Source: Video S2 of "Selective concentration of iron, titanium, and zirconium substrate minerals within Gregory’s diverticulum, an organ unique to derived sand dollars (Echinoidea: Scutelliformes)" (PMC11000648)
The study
Juvenile sand dollars of certain groups store sand grains from the substrate in Gregory's diverticulum, a blind pouch of the digestive tract. The authors compare the minerals in this organ with those in the substrate, using optical, X-ray and electron microscopy methods, and also watch living animals under a stereomicroscope.

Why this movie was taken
It is part of the observations on how living juveniles handle grains. It shows a living juvenile Echinarachnius parma filmed from below through a glass-bottom dish, so the oral surface faces the camera. The view is a close-up of the peristome (the mouth opening). The paper names oral spines and buccal tube feet as structures in this region; nothing is labelled in the frames. No stain or fluorescent marker is mentioned. Single panel; no clock or scale bar, and playback speed is not stated. Many frames are repeats.

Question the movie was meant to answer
What happens to mineral grains that come near the mouth, and which structures, if any, handle them?

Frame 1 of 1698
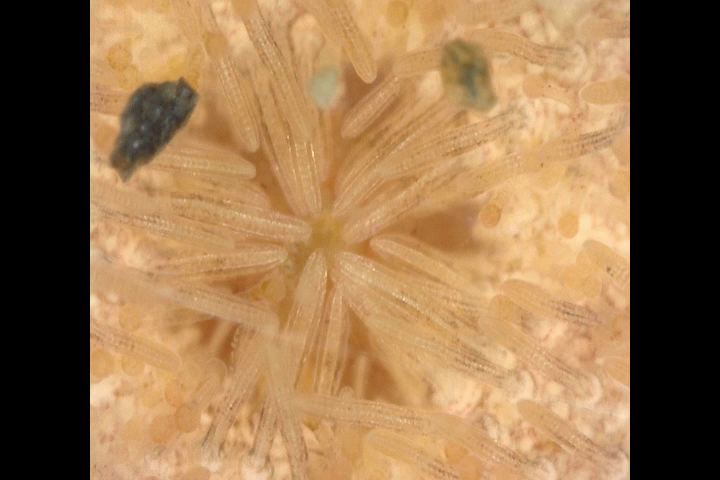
The mouth of this juvenile *Echinarachnius parma* is at rest under a guard of oral spines, which arch in from the rim of the peristome so that their tips nearly meet over its centre. Each spine is a rod of porous calcite under a thin living skin, visible here as translucent, lengthwise-ribbed shafts. In echinoids generally, such spines pivot on a ball-and-socket joint, moved by muscles at the base and stiffened by a collagen catch tissue. The small, rounded, ribless knobs between the spines are probably tube feet, some seen end-on. These soft organs are extended by water-vascular pressure, bent by muscle, and can feel and stick to particles. The yellowish-green patch where the spines converge probably marks the mouth; the jaws cannot be made out.

Three mineral grains, one dark, one mottled and one pale, lie around the edge of the spine ring. The dark and mottled ones overlap spines on the side facing the glass, and no grain is at the mouth. One still frame cannot show whether any is being held. The movie can test whether spines, tube feet or both bring grains inward, turn them away or ignore them. Reaching the mouth would be only a first step toward storage in Gregory's diverticulum, which lies out of view.

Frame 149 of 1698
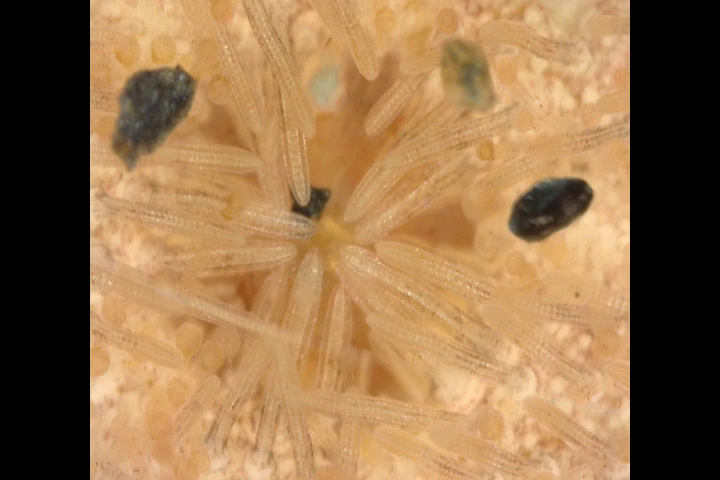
The feeding apparatus is now bringing a grain to the mouth and admitting it beneath the spine guard. A small dark grain appears outside the guard between the pale and mottled grains, moves inward, then blurs as it sinks away from the glass into a gap between spines. It now lies beside the yellowish mouth area, with spine tips crossing over it. Spines on that side have parted and shifted, so the guard seems to work as a gate, with the spines probably steering or pressing the grain. Swallowing has not been shown.

A second, oval dark grain enters from the opposite flank and advances toward the mouth. Soft, rounded tube feet keep changing position around its path, and translucent lobes lie at its inward edge; adhesion and pulling by tube feet is likely, but no grip is resolved. The large dark grain turns with little net travel, while the pale and mottled grains stay put, perhaps stuck to the glass. Such different fates on all sides argue against simple drift in a common current.

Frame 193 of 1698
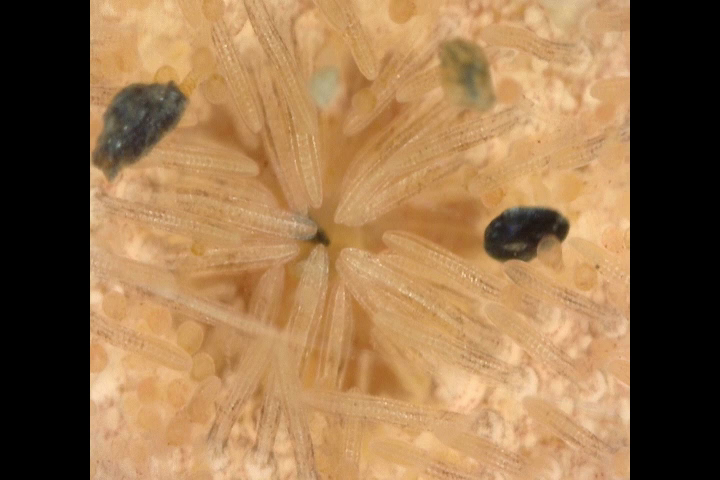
The two kinds of appendage now appear to divide the work: spines close over the grain already at the mouth, while tube feet handle the one still approaching. The first grain slips further under the converging spine tips until only a dark sliver shows at the centre. A neighbouring spine swings across the place it occupied, so the guard is probably pressing it mouthward. Whether it has been swallowed is still unclear.

The oval grain edges inward while tilting steeply, then swings back the other way. From the steep phase onward, a rounded tube-foot tip stays against its outer flank and finally overlaps its glass-facing surface. This persistent contact strengthens the case for tube-foot handling, though adhesion and pushing cannot be told apart. Spines facing this grain also part, widening a gap toward the mouth.

The large dark grain turns and shifts outward, perhaps moved by adjacent tube feet, so handling does not always carry grains inward. The pale and mottled grains stay put.

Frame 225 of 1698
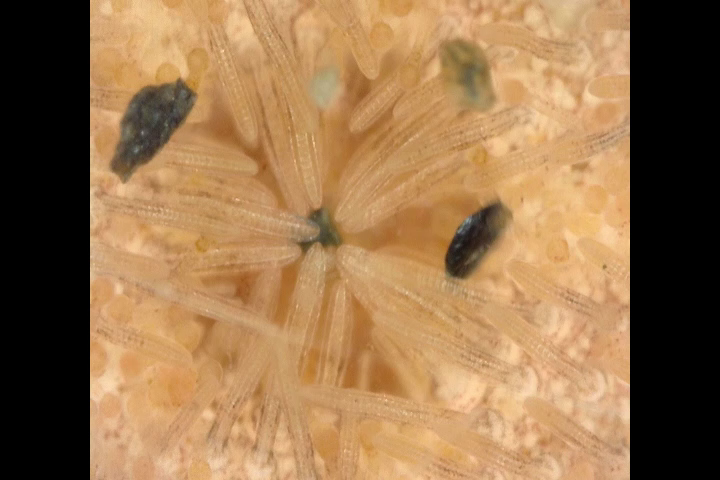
The animal works the oval grain into the gap leading to the mouth with a tube foot and a spine acting at opposite ends. The tube-foot tip slides onto the grain's outer end as the grain tilts and shifts inward, and it is still there as a translucent cap at the end of the interval, which suggests attachment. As the grain advances, its inner end meets a spine shaft and it pivots steeply there. The spine lining the gap also swings aside onto its neighbours, widening the passage. Basal muscles probably drive this swing, but the frames cannot show whether the spine turns the grain or only acts as a fulcrum while the tube foot pushes or pulls.

The first grain has not been swallowed: more of it emerges between the converging spine tips. It has probably slid from under one spine toward the mouth's centre, although rising back toward the glass would look similar.

The large dark grain turns and shifts slightly inward, reversing its earlier outward movement, with tube feet still at one end. Handling there remains back-and-forth.

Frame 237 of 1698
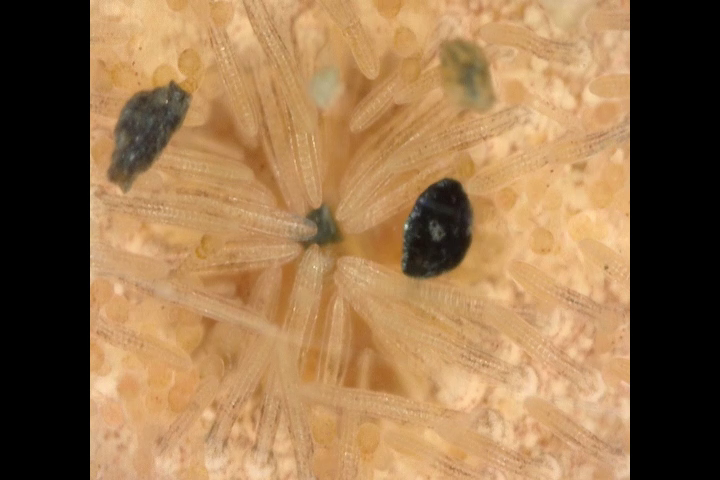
The animal rolls the oval grain from on edge to face-on and advances it toward the mouth, so that it now spans the gap between two groups of oral spines. The turn is uneven: the grain first swings upright while still edge-on, barely moves, then abruptly shows its broad face and shifts inward. A rounded, translucent tip covers its outer end until the flip, so the tube foot was probably still attached while the inner end rested on the spine.

That tip is no longer clear after the flip. It may have let go, or the roll may have hidden it. Because the bordering spines move little, tube feet, perhaps including some hidden behind the grain, are likelier to drive the roll, with the spines as rails or pivots. Face-on, the grain may be too broad for the narrowing gap and need another turn.

The first grain stays beneath the spine tips, still unswallowed. The large dark grain turns slightly beside its tube feet, without inward progress.

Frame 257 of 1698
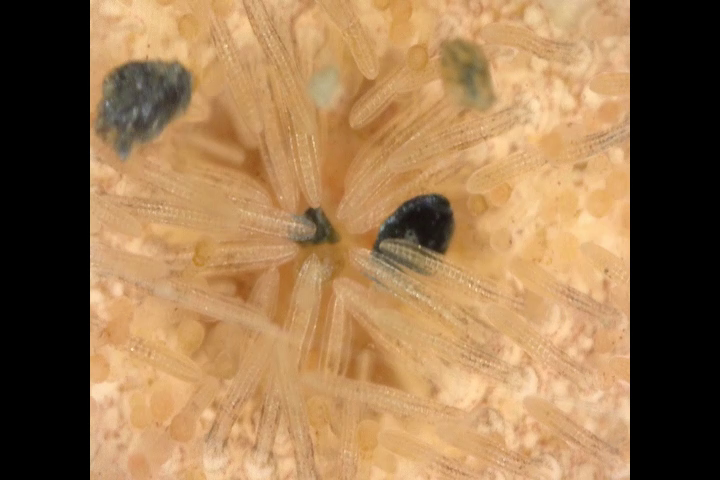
The spine guard is now closing over the oval grain as the animal works it further toward the mouth. Spines bordering one side of the gap first lap over the grain's near edge, then two swing across its glass-facing surface while that end slides beneath them and the grain tilts and advances. The spines are therefore more than the passive rails I suggested: basal muscles probably swing them, pressing or confining the grain, while hidden tube feet may still push it.

The large dark grain gives the clearest sign yet of tube-foot adhesion. A rounded tip at its corner proves to be the end of a slender stalk that lengthens as the grain slides around the spine ring and stays joined to that corner. The grain then rapidly turns and jerks outward as the stalk shortens, probably through retractor-muscle contraction and elastic recoil, perhaps with help from other feet.

The first grain tilts slightly under the spine tips but remains unswallowed.

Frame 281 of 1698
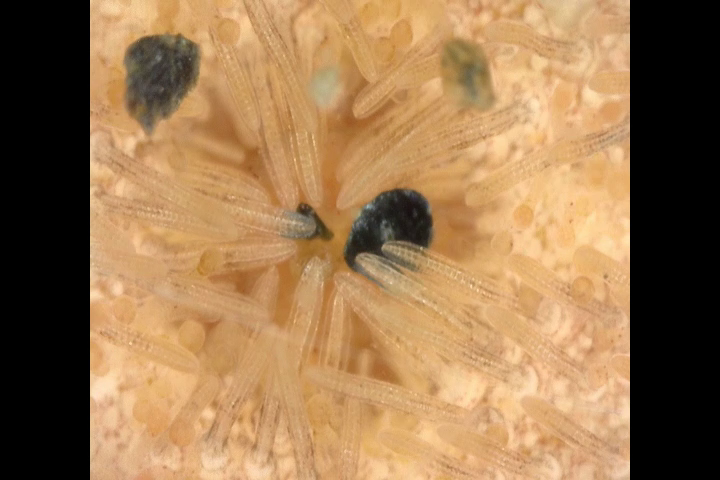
The animal is opening one side of the spine guard while holding the other, letting the oval grain advance almost to the mouth. Spines facing its path draw back toward their neighbours first. The grain then turns its broad face to the glass and moves inward faster, filling the widened gap. My earlier concern that it was too broad to pass face-on underestimated how far the guard can yield.

The two spines lying across the grain stay nearly in place while its leading end slides out past one of their tips. They therefore seem to confine it rather than rake it inward, and the drive probably comes from tube feet hidden behind the grain, though none is seen gripping it.

The first grain narrows to a sliver under a spine tip, so it has turned or sunk deeper; swallowing is still unproven. The large dark grain swings back after its recoil but travels around the spine ring, no nearer the mouth.

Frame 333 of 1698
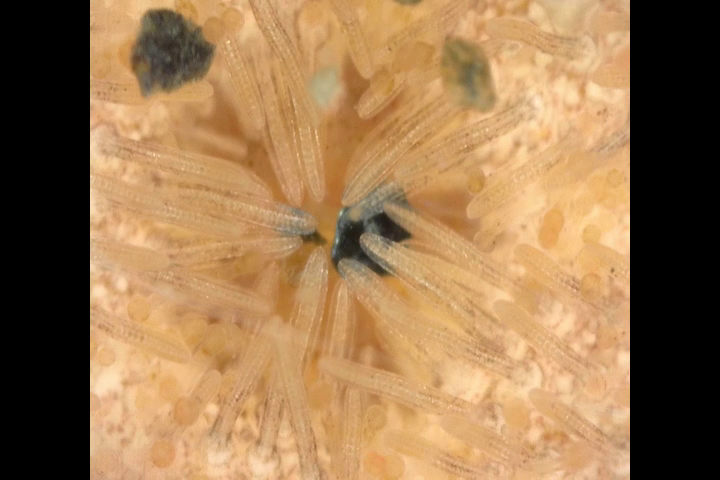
The animal now closes the spine guard from both sides, caging the oval grain at the edge of the mouth. The spines that had parted to admit it swing rapidly back across its glass-facing surface, while the grain tilts and shifts slightly inward. It then stays almost still beneath them, before a spine from the opposite bank sweeps over its outer end. This sequence of open, admit, clamp and hold suggests that basal muscles adjust the spines after contact with the grain. My view that spines mainly confine it now looks too narrow: the closing bank may also press it inward, although hidden tube feet could still supply the push.

The first grain's exposed upper part disappears beneath a spine tip, leaving a small sliver at the mouth. The grain has turned, sunk or simply been covered, so swallowing remains unproven.

The large dark grain turns and moves outward with tube feet against one corner, again without progress toward the mouth.

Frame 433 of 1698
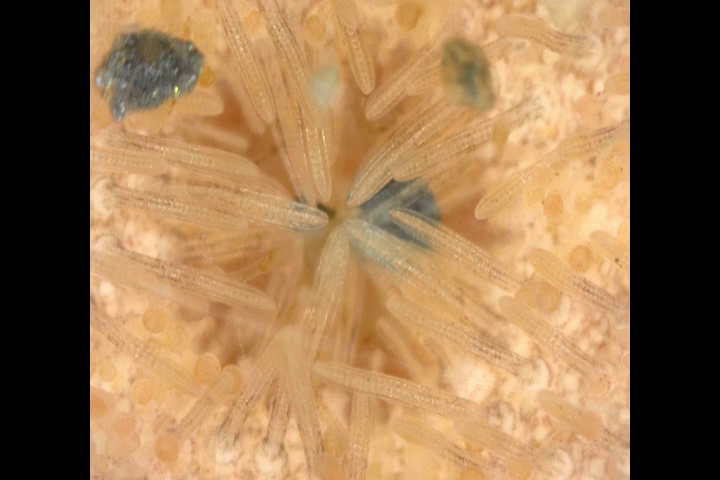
The animal now tilts the oval grain and laps more spines across it, holding it under the guard instead of drawing it straight into the mouth. The grain's crisp dark face gradually turns hazy and pale as it turns behind the translucent spines, while spine tips close over the place its leading end occupied. It also ends slightly farther from the mouth's centre. Tilting and covering explain much of the haze; the guard or hidden tube feet may also have pressed or pulled it a little away from the glass. It is not seen to be swallowed.

At the mouth itself, a small rounded, translucent tip emerges beside the first grain, sweeps across it through most of the interval, then briefly lies with a smaller one over a spine tip at the centre. These are probably buccal tube feet. After they withdraw, a dark sliver shows on the opposite side of that spine. The feet may have repositioned the grain, though the spine's own swing could also have uncovered it.

The large dark grain rocks back and forth beside a tube-foot tip and ends about as far from the mouth as it began, so contact still brings it no nearer.

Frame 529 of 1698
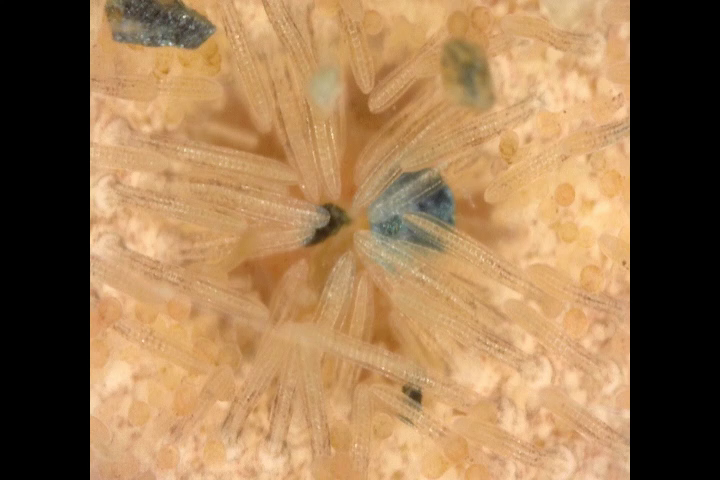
The animal is still working both captured grains beneath the spine guard, without swallowing either, while a third arrives. At the mouth, more of the first grain emerges on both sides of a spine tip that itself hardly moves, so the grain has probably turned or risen. Neighbouring spines draw back from the centre, and a soft lobe, perhaps a tube foot, appears beside the spine bank, but no grip on the grain is seen.

The oval grain tilts to a narrow, dark profile, then rolls back to show its broad, hazy face slightly farther from the mouth. Its haziness thus follows its tilt behind the translucent spines, more than any clear change of depth.

A new small dark grain enters from outside the guard, moves inward quickly, then slows and slides sideways among outer spines, one of which overlaps it. Tube feet may have carried it there.

The large dark grain turns edge-on and shifts outward, with rounded tube-foot tips along its inner side.

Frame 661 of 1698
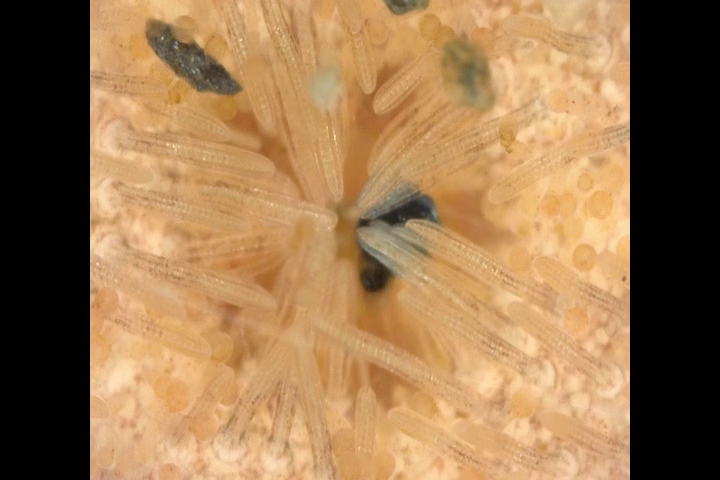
The animal now seems to be taking the first grain into the mouth, though it has not been seen to be swallowed. Spines close over its outer part, leaving a dark spot between their tips at the mouth's centre. That spot then shrinks and fades in a gap that stays open, without reappearing beside the spines. Sinking inward explains the fading better than simple covering, but the jaws remain hidden and the grain could still be held just inside or beneath the guard.

The oval grain turns to a darker, narrower profile and edges inward beneath the spines, bringing its end close to the place the first grain vacated. The third grain lingers among the outer spines, then abruptly turns, slips beneath a long spine and shoots inward within about 20 frames, ending under the guard beside the oval grain. This dash, after a long wait, suggests a sudden pull by a tube foot, though none is seen gripping it.

The large dark grain first slips outward, then turns lengthwise and moves inward with tube-foot tips along its sides, so its handling is no longer without inward progress.

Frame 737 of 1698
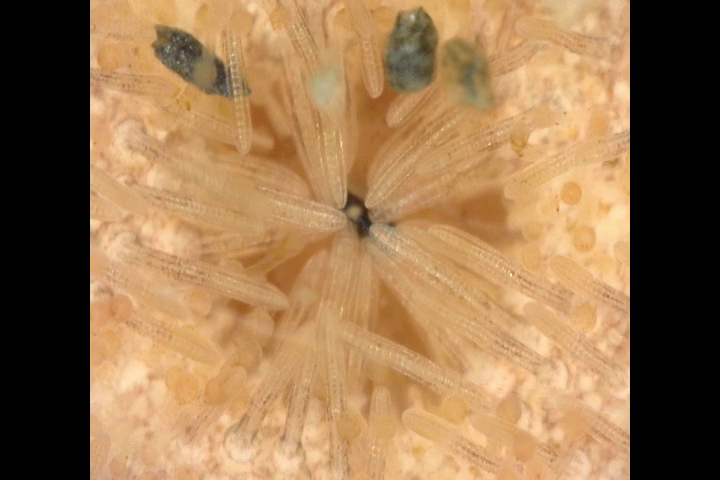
The animal now brings both captured grains to the mouth and packs them beneath the converging spine tips. The oval grain first slides out from under its spines to the centre, then turns edge-on while spines on that flank swing away. This clears the view of the third grain, a separate dark body behind it. A rounded tube-foot tip settles on that body's flank, crosses to the oval grain's inner end as the two come together, then withdraws. Spines sweep back in and cover the third grain, leaving a strip between their tips that can be followed as the oval grain on edge. Basal muscles probably close the spines, while the tube foot and perhaps the jaws draw the grains in; swallowing is unproven.

A small pale spot stays in one place in front of the passing grains, so it lies nearer the glass than they do. It is separate from the yellowish patch beside it, which may still mark the mouth.

A new large mottled grain advances from outside, the first of such size. A spine and then a tube-foot tip overlap the large dark grain, which moves little.

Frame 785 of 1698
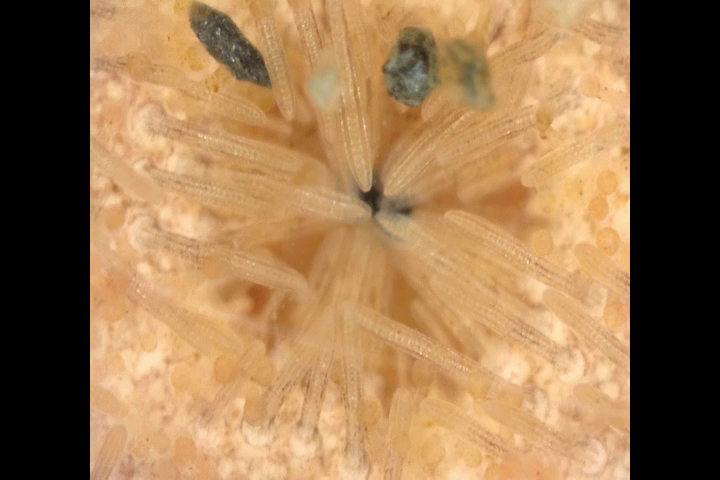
The whole animal is now creeping across the glass while still holding grains under its spine guard. Mouth, spines and spine bases shift together past the pale and mottled grains, which stay fixed, confirming that these lie against the glass. Small walking spines and tube feet probably drive the slide. The pale central spot also stays fixed until a spine tip crosses its place, so it is probably debris on the glass.

At the mouth, a second hazy dark patch emerges in the gap beside the central one, with a spine tip between them. This could be one grain turning beneath the spine or two packed grains; neither is seen swallowed. A tube foot stretches its stalk across the neighbouring spine bank and sweeps its empty tip sideways, probably searching for particles.

The new large grain tumbles while the mouth draws nearer to it, partly because the animal moves. The large dark grain largely travels with the animal, so tube feet or spines probably still hold it.

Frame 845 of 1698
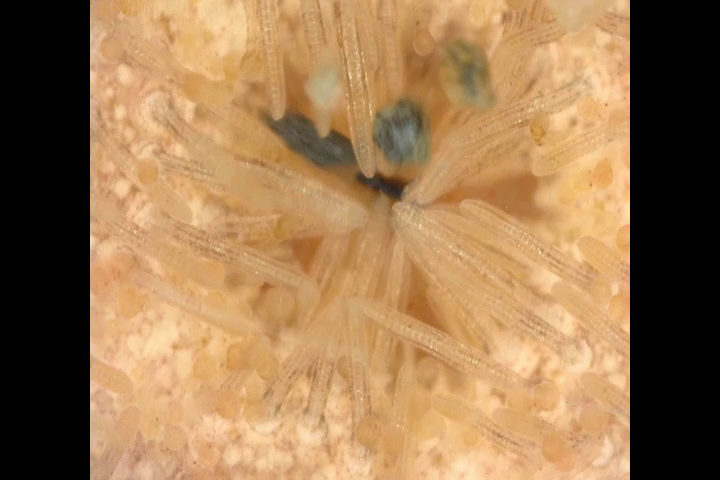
The animal now opens one side of its guard and brings in two large grains at once, taking even the long dark grain that had circled the spine ring. This grain first swings from steep to flatter with little travel, then slides under one spine tip after another until its leading end nearly reaches the mouth. It softens as it goes, from fast movement or from sinking away from the glass. The rounder, faceted grain first drifts outward, then darts inward beside it.

The body still creeps a little toward the fixed grains, by about half a spine's width, but both newcomers travel several times farther and pass those grains, so creeping explains little of their approach. The opposite spine bank swings back only as the grains arrive, widening the gap, which suggests a response to contact. Hidden tube feet probably supply the pull, though no grip is seen.

At the mouth, the hazy side patch fades while the dark mass emerges on the other side of a spine tip, then shows as a strip. A single grain pivoting now seems slightly likelier than two packed grains; swallowing remains unproven.

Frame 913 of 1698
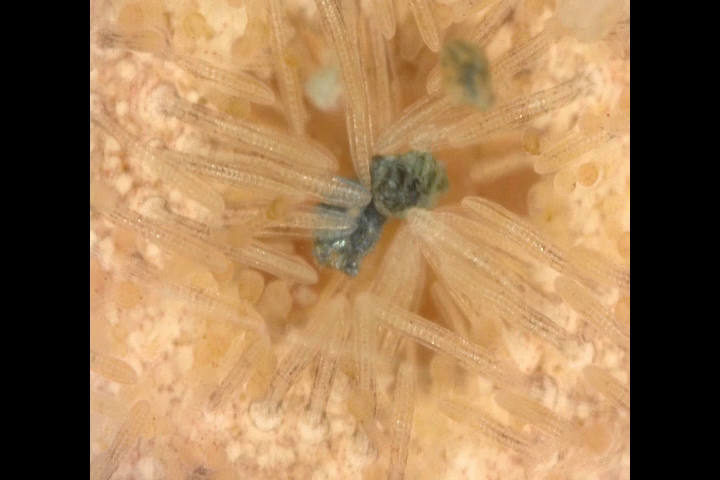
The animal now has both large grains at the mouth's entrance and is turning them beneath its spine guard instead of drawing them straight in. They arrive quickly, the faceted grain covering the dark strip of earlier captures. The long dark grain then swings around its inner end, passing beneath one spine bank and rolling its broad face to the glass. Once it slows, spines lap across that face one after another and stay there. Basal muscles probably swing the spines onto the grain to clamp it, while hidden tube feet, or the second grain, supply a pivot.

The faceted grain stays close to the centre, then rolls to show a different face and shifts slightly outward, so arrival does not mean immediate entry. The grains fixed on the glass barely shift, so this is handling, not creeping.

A dark sliver of the earlier captures briefly reappears on the faceted grain's far side, between it and the neighbouring spine bank, before being hidden; its loss from view is not evidence of swallowing.

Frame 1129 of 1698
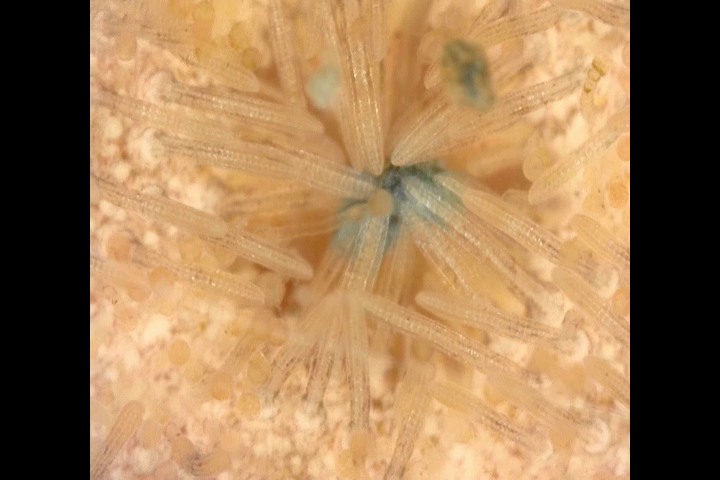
The animal now clamps both large grains at the mouth and closes the spine guard over them, with tube feet reaching in at the centre. A spine swings onto the faceted grain early and stays there as neighbours close in. Spines from an adjacent bank then advance over the long dark grain, so the clamp tightens from several sides, probably by basal muscles.

The long grain dims, partly disappears, re-emerges beneath a spine, then fades to a pale patch, while the faceted grain loses its clear face later. Turning, and the translucent spines lapping over them, explain much of this; the frames cannot show whether the grains are also forced deeper. Neither is seen swallowed.

Rounded tips, probably buccal tube feet, appear between the grains, withdraw from view, and return; one finally lies over the converging spine tips, at the end of a slender stalk that reaches in from beside a spine bank. They may be feeling or adjusting the grains, but no pull is visible. The body makes little net progress past the grains on the glass, so creeping does not explain these movements.

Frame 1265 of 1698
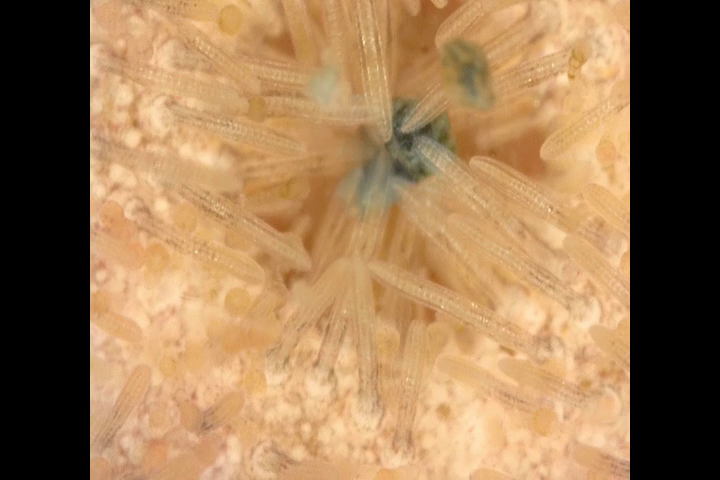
The animal briefly loosens its clamp, re-sets it, then carries both large grains along as it creeps across the glass. The buccal tube-foot tip leaves the centre first, drawing back along its stalk. Spines over the faceted grain then draw back, and the grain turns its broad, textured face into view and shifts slightly outward; the long grain beside it also becomes clearer. Both had therefore stayed close beneath the spines, hidden mainly by covering and tilting.

One spine soon laps back over the faceted grain, and another closes from the opposite bank by the end. Basal muscles probably drive this release and regrip, which could let hidden tube feet reorient grains too large to enter.

Late in the interval, mouth and spine bases slide past the grains fixed on the glass, while both large grains travel with the mouth. They are thus held by the animal, though neither is seen swallowed.

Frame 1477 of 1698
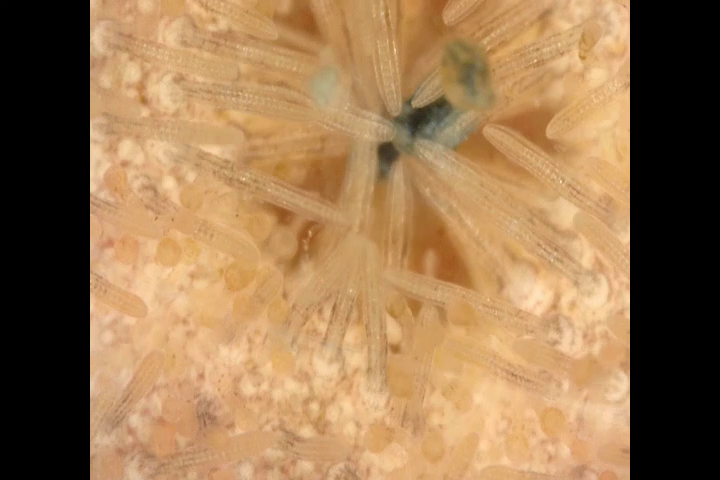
The animal turns the faceted grain lengthwise toward the mouth while closing the spine guard over the long one, as if fitting oversized grains to a narrow entrance. Spines first draw off the faceted grain, which shifts outward and shows a broad, jagged face. It then swings until one end points to the centre, and spines lap over its outer flank, leaving a narrow radial strip. The pivoting probably comes from hidden tube feet working against spines moved by basal muscles.

The long grain first sharpens, then is progressively covered until almost nothing shows as a spine from another bank crosses the centre. A dark patch later reappears in that gap as spines shift aside; it may be the long grain turned edge-on or an earlier capture, so its disappearance was not proof of swallowing.

Slender, stalked tips, probably buccal tube feet, extend into the open space beside the spines but touch neither visible grain. The body first completes its creep, by about one spine's width past the fixed grains and carrying its catch along, then nearly stops while the grains are turned.

